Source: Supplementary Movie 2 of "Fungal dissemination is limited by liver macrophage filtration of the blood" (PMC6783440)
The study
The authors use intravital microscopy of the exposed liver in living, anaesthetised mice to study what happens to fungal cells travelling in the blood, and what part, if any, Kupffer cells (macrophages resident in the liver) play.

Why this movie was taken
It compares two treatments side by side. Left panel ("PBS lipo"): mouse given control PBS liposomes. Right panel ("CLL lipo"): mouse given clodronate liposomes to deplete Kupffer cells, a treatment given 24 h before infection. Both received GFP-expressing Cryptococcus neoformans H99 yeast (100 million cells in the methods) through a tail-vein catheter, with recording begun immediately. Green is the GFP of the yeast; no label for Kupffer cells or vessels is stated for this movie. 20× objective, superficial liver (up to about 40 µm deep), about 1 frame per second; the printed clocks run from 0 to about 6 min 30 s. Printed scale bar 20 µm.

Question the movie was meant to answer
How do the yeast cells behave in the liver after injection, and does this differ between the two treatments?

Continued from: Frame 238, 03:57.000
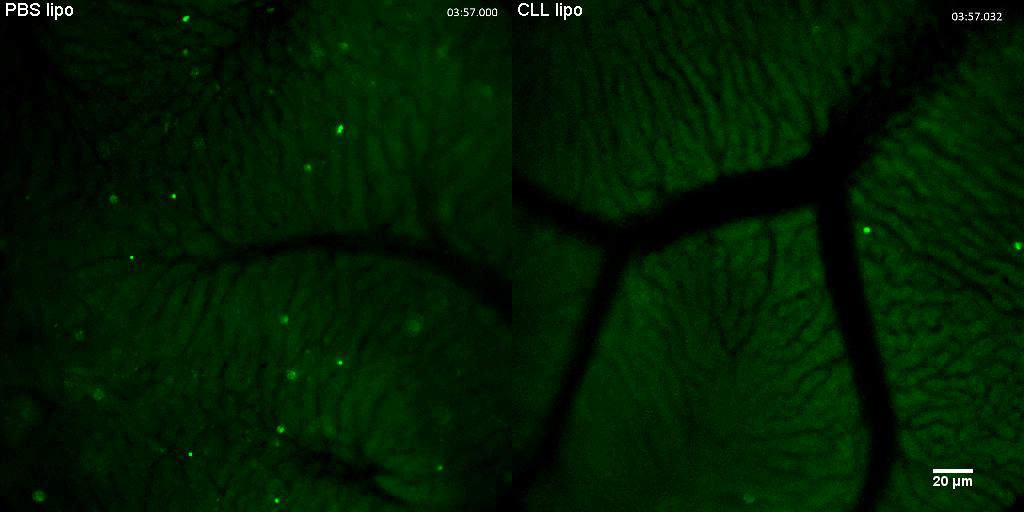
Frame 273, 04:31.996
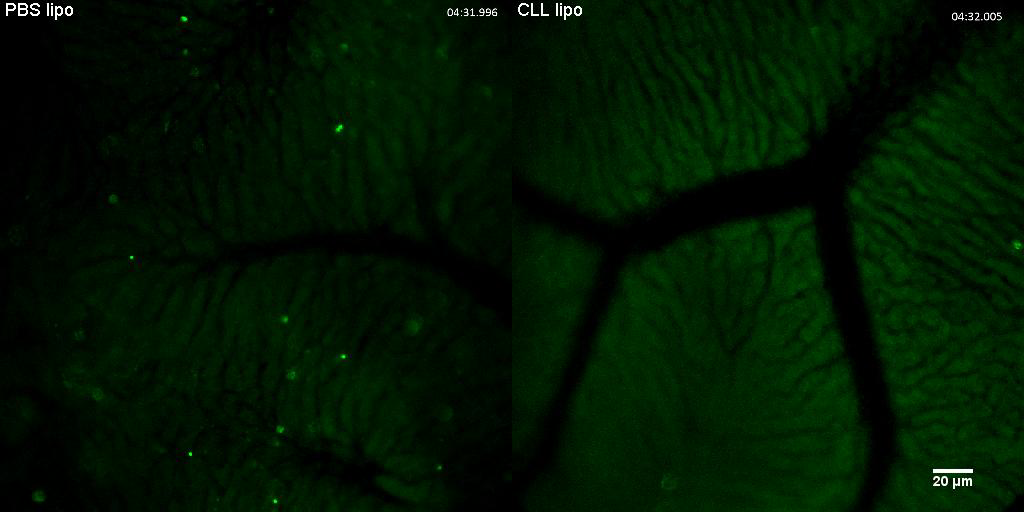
The clodronate liver passes a burst of yeast and then loses a long-held one. Between 4:04 and 4:10 one yeast crosses about 75 µm of the lower bed to the left branch while another covers about 90 µm toward the right branch; more reach the branches by 4:24. All go straight through. The yeast beside the large vessel, held for about 95 s, stays put through 4:24, shifts about 7 µm toward the vessel by 4:26 and is gone a second later, presumably drained away. Blood could have freed it from a tight spot or a weak adhesive contact; release argues against engulfment by an anchored macrophage. The lower edge yeast and the dim one in the upper sinusoids persist, and a faint ring in the lower bed at 4:32 may be a deeper yeast.

The PBS liver also lets go: one upper-bed yeast is gone by 4:03, and another moves about 17 µm toward the broad vessel by then, vanishing by 4:09. A lower-bed yeast creeps about 3 µm. Most others remain fixed, with no clear new captive, so retention is still better, plausibly through unseen Kupffer cells.

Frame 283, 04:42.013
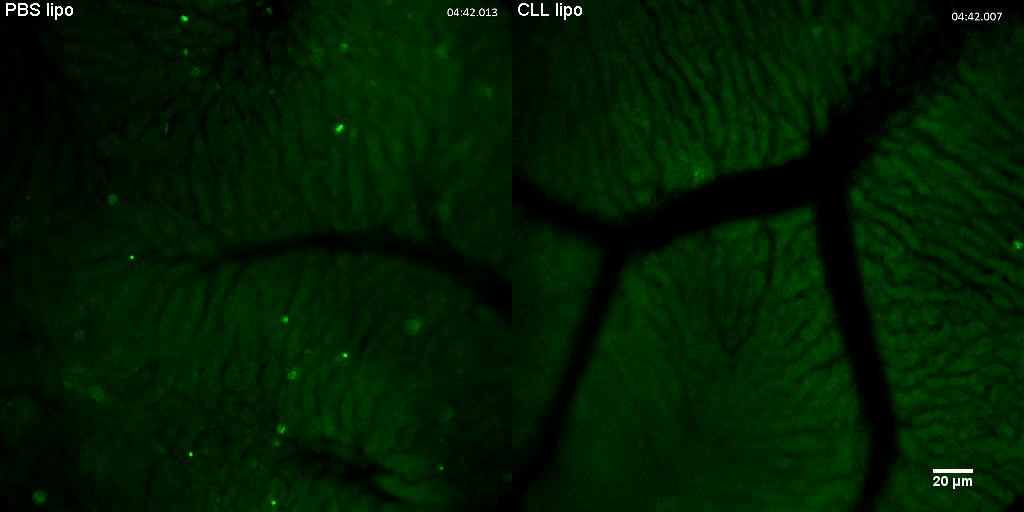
The clodronate liver keeps clearing yeast into its large vessels, passing what look like three cells through separate sinusoids in ten seconds. The faint ring in the lower bed was indeed a yeast, probably below focus: it travels about 20 µm by 4:34, another 20 µm in the next second toward the left branch, and is gone by 4:37. A second appears beyond the right branch at 4:34, covers about 19 µm in one second to the vessel's margin, and also vanishes by 4:37. A third shows in the upper bed at 4:40, runs about 15-20 µm per second and reaches the central vessel's edge by 4:42. A separate faint ring arrives in the upper bed at 4:38 and stays through 4:42, probably a deeper yeast that has stopped. The lower edge yeast and the dim one in the upper sinusoids also remain held.

The PBS liver keeps its captives in place on both sides of the broad vessel, with shifts of only a micrometre or so and no clear release. Yeast-binding Kupffer cells could explain the difference, but wedging remains possible, and unequal delivery cannot be excluded.

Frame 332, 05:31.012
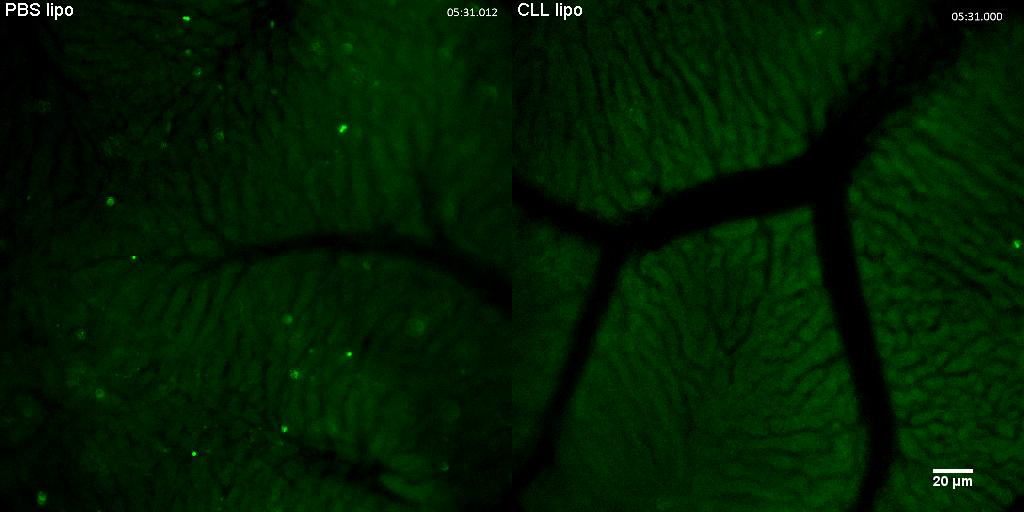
The PBS liver keeps almost all of its catch for this whole 49 s. Yeast on both sides of the broad vessel stay in place relative to one another, and a shared drift of about 1 µm fits tissue movement rather than slipping. A captive at the lower border is missing by 5:31, but it lay so close to the edge that it may simply have drifted out of view. A dim yeast settles in the upper bed near 4:52 and sharpens at 5:05. Some others brighten while their neighbours blur, which points to focus, since five minutes is too short for growth. Such durable holding suits adhesion to Kupffer cells, though wedging would look the same and engulfment remains unshown.

The clodronate liver still passes cells: one crosses the upper bed to the large vessel between 4:46 and 4:48, a diffuse one beside the upper large vessel at 4:58 is gone within 3 s, and another runs about 65 µm toward the right branch from 5:17. The dim yeast in its upper sinusoids, in place since 0:48, brightens near 5:12 with barely any movement, probably a focal change rather than a new capture. With the faint upper ring and the lower edge yeast, it shows that some retention survives there through tight vessels, endothelium or leftover macrophages.

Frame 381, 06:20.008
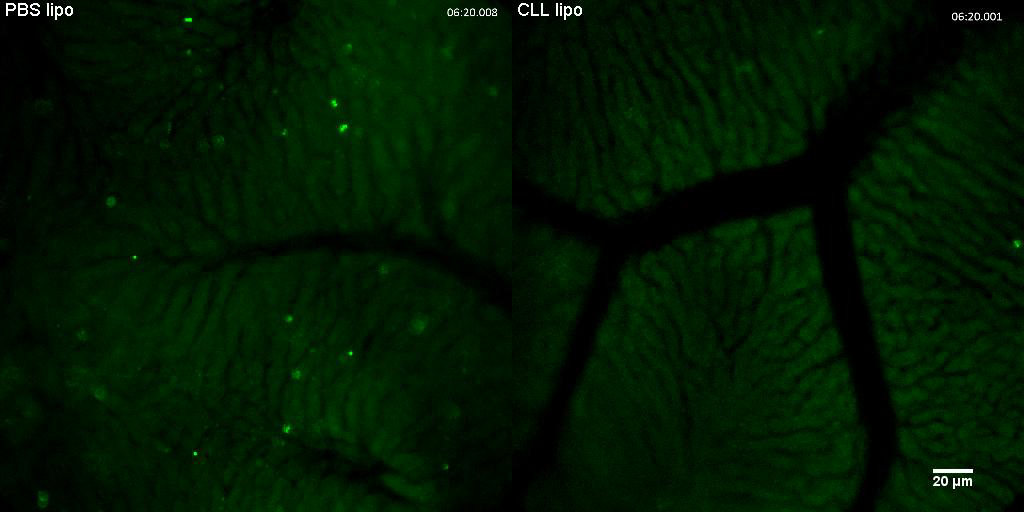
The PBS liver is still capturing yeast late in the run, including one it had let go, and the clodronate liver mostly passes them on. In the PBS liver, a yeast held near the upper field edge since about 3:46 breaks loose at 5:31, slides about 60 µm along the upper bed with a pause at 5:35-5:37, and is caught again at 5:43. A newcomer in the upper bed from 5:41 creeps toward a long-held captive at about 4 µm per 8 s, then about 2 µm by 6:20, as if its grip were tightening. A third, beside the broad vessel, rests from about 5:39. Other captives stay fixed.

In the clodronate liver, streaks cross the large vessels at 5:47 and 5:56, a yeast covers about 85 µm of the lower bed in 10 s from 5:55, and another runs through the upper bed at 6:10-6:13. A faint spot stops in the upper sinusoids at about 6:15. With it, only the dim captive, the faint ring and the lower edge yeast remain. The contrast supports Kupffer-cell capture plus a weaker, independent means of retention; engulfment remains unshown, and one field per treatment limits the conclusion.

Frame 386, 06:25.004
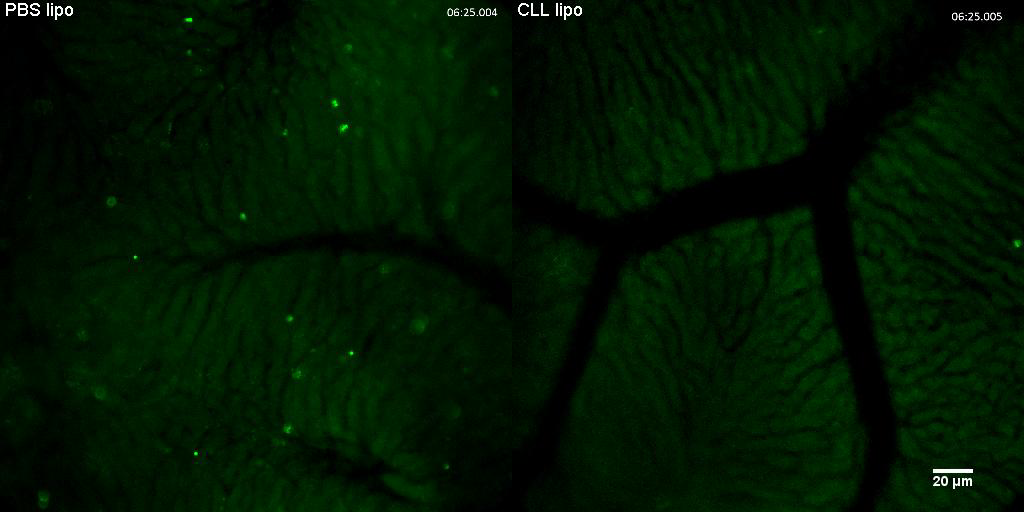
Blood is pulling another captive loose in the PBS liver, so holding there stays reversible to the end of the run. A dim, blurred yeast in the upper bed, in place since about 4:52, had crept a few micrometres and shifts about 2 µm in the first second, then 8, 4, 12 and 15 µm in the following ones. By 6:25 it has travelled about 40 µm along the plates and lies just short of the broad vessel, still in view. It sharpens as it leaves, probably because its sinusoid carries it into the focal plane. The brief slowing suggests one more snag, and the later acceleration fits a lost grip in faster blood near the outlet. Release after some 90 s argues against full engulfment by an anchored macrophage. Its neighbours, including the yeast recaptured at 5:43 and the late creeper, do not move.

The clodronate liver shows no clear passage in these 5 s; its edge yeast and the faint captives in its upper sinusoids remain.

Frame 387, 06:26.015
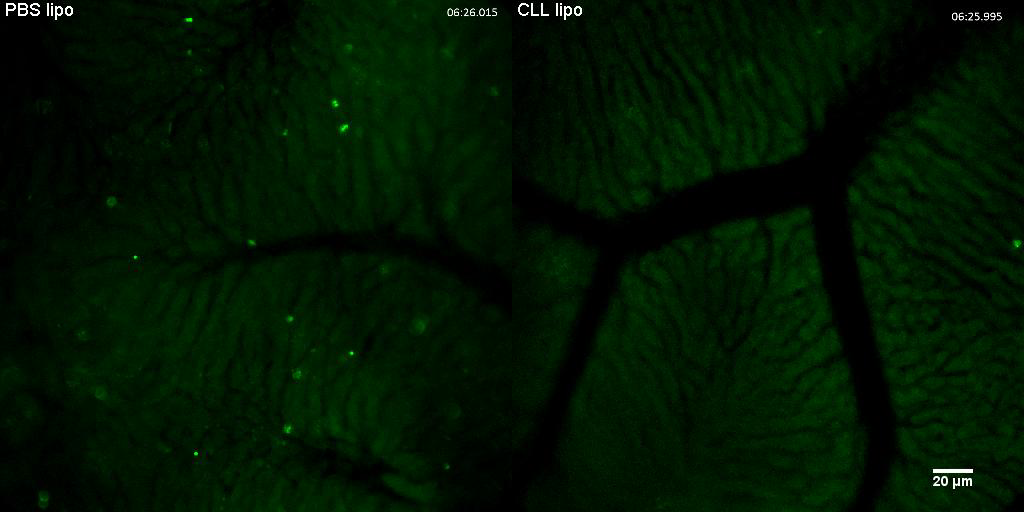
The freed yeast in the PBS liver has reached the margin of the broad vessel, completing its passage out of the sinusoidal bed. It covers about 14 µm in this second, much the same as the 15 µm of the second before, so the acceleration I described has levelled off. That pace is well below usual sinusoidal blood flow, so the cell is probably still rubbing along the capillary wall or briefly catching at the outlet, although one sample per second could hide a quick slide followed by a stop. Its path again supports drainage into this vessel. It has not yet visibly been swept downstream.

The bright captives in the upper bed and those in the lower bed keep their places, so the release is local rather than a general surge of flow or a tissue shift. Whatever holds them, Kupffer cells or tight walls, remains unseen.

The clodronate liver shows no arrival or departure. Its edge yeast and the dim captive held in its upper sinusoids since 0:48 stay put.

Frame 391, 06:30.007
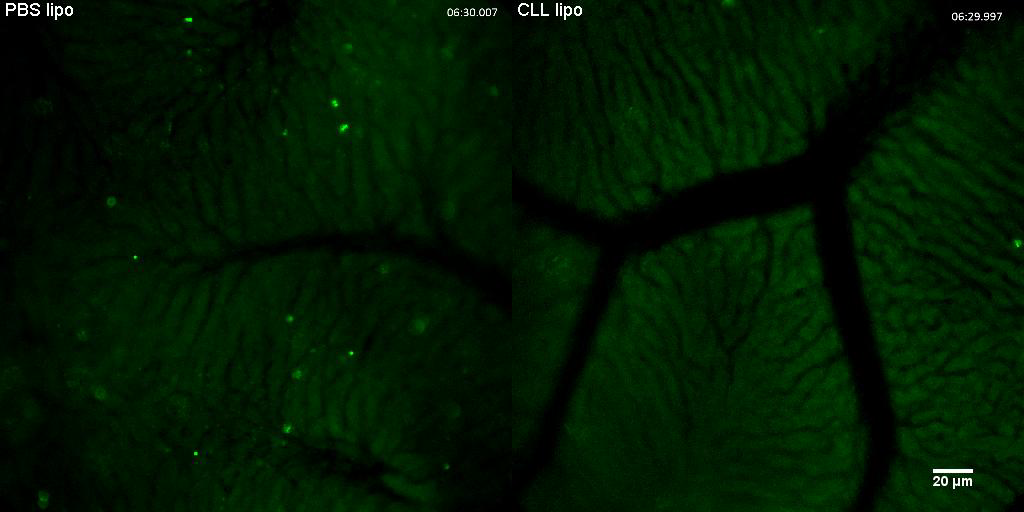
Blood completes the washout of the freed PBS yeast: within a second it enters the broad vessel as a short streak roughly 13 µm further on, and by 6:28 it is gone from that place, presumably swept downstream. This confirms that a yeast can leave the sinusoids after being held. The bright captives on both sides of the vessel do not move, so most of the catch survives to the end: about 19 stationary signals that were absent at the start.

In the clodronate liver, one or more yeast cross a large vessel at 6:28 as a broken streak about 23 µm long, absent a second later. Another signal appears at the upper field edge at 6:30, too late to call held. Only the lower edge yeast, the dim captive and two fainter signals in the upper sinusoids remain, about four in all.

Yeast therefore still reach the clodronate liver, but far more stay in the PBS field. Depletion of Kupffer cells would explain this, with tight vessels, endothelium or leftover macrophages holding the few others. The cells responsible remain unseen, engulfment is unshown, and one field per treatment cannot rule out unequal delivery or anatomy.

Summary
The liver filters blood by passing it through narrow sinusoids between hepatocyte plates toward broad vessels; nearly every yeast that can be followed runs toward these, so they are probably draining venules. Both livers begin almost free of yeast. By 0:49, yeast are reaching both, and by 1:21 their fates are diverging. In the PBS liver, many yeast slow in steps and stop, and captives build up on both sides of the broad vessel, from about 14 new signals at 1:21 to about 20 at 4:02 and 19 at the end. Some slip free after minutes, as at 2:40, 2:53, 3:49-4:02, 5:31 and 6:21, and at least two of these are caught again further along.

In the clodronate liver, yeast keep arriving but most cross the field without stopping, typically by 10-20 µm per second. A yeast at the upper edge leaves at 1:24, a second, held for over three minutes, leaves at 3:49-3:53, and one beside a large vessel holds from 2:49 to 4:24 and is gone by 4:27. At the end about four remain: a lower edge yeast, a dim one held since 0:48, and two fainter signals. In other work, Kupffer cells capture Cryptococcus through complement C3 and CRIg (PMC7960509); here they are unseen.

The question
The movie answers partly. Yeast behave differently in the two fields: many arrest for minutes in the PBS liver, whereas most pass through the clodronate liver. Compare 0:00 with 1:21, 4:42 and 6:30. Delivery does not explain this simply. A rough count of moving yeast in the first two minutes gives about 21 in the PBS field and 16 in the clodronate field, yet few of the latter stay. After 4:00 the counts are about 5, mostly released captives, against 13, so yeast keep coming on the clodronate side while few new ones appear on the PBS side, as expected if the PBS animal is clearing its blood, though local flow could also change. The contrast fits Kupffer-cell capture, but the movie shows neither those cells nor their depletion, does not show engulfment, and offers one field per treatment with different vessel anatomy. Distances rely on the printed bar, which makes the plates look two- to threefold too narrow, so true distances and speeds may be larger.

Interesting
First, arrest is often stepwise and reversible, even after minutes in both livers; in another movie of the paper, from wild-type mice, a yeast held for minutes also disappears from its site. Early holding may be weak adhesion or wedging that precedes any engulfment. I am confident of the movement but not its cause. Labelling Kupffer cells and sinusoids, imaging faster in three dimensions, and comparing yeast with size-matched inert beads would separate these.

Second, a few yeast are held after clodronate, and one was seen braking from 20 to 5 µm/s before stopping at a vessel margin (2:42-2:49). Surviving macrophages, endothelium or tight vessels could hold them. The retention is clear, but its source is open. Counting residual Kupffer cells at each arrest site, and testing a genetic depletion, would help.

Third, PBS capture may favour particular sites: by 6:20 a late yeast settles near a long-held captive in the upper bed, and at 6:30 the two lie roughly 13 µm apart. A shared macrophage or a narrow stretch could explain this, but chance could too, so my confidence is low. Mapping many arrests against labelled macrophages and vessel width, compared with random positions, would test it.

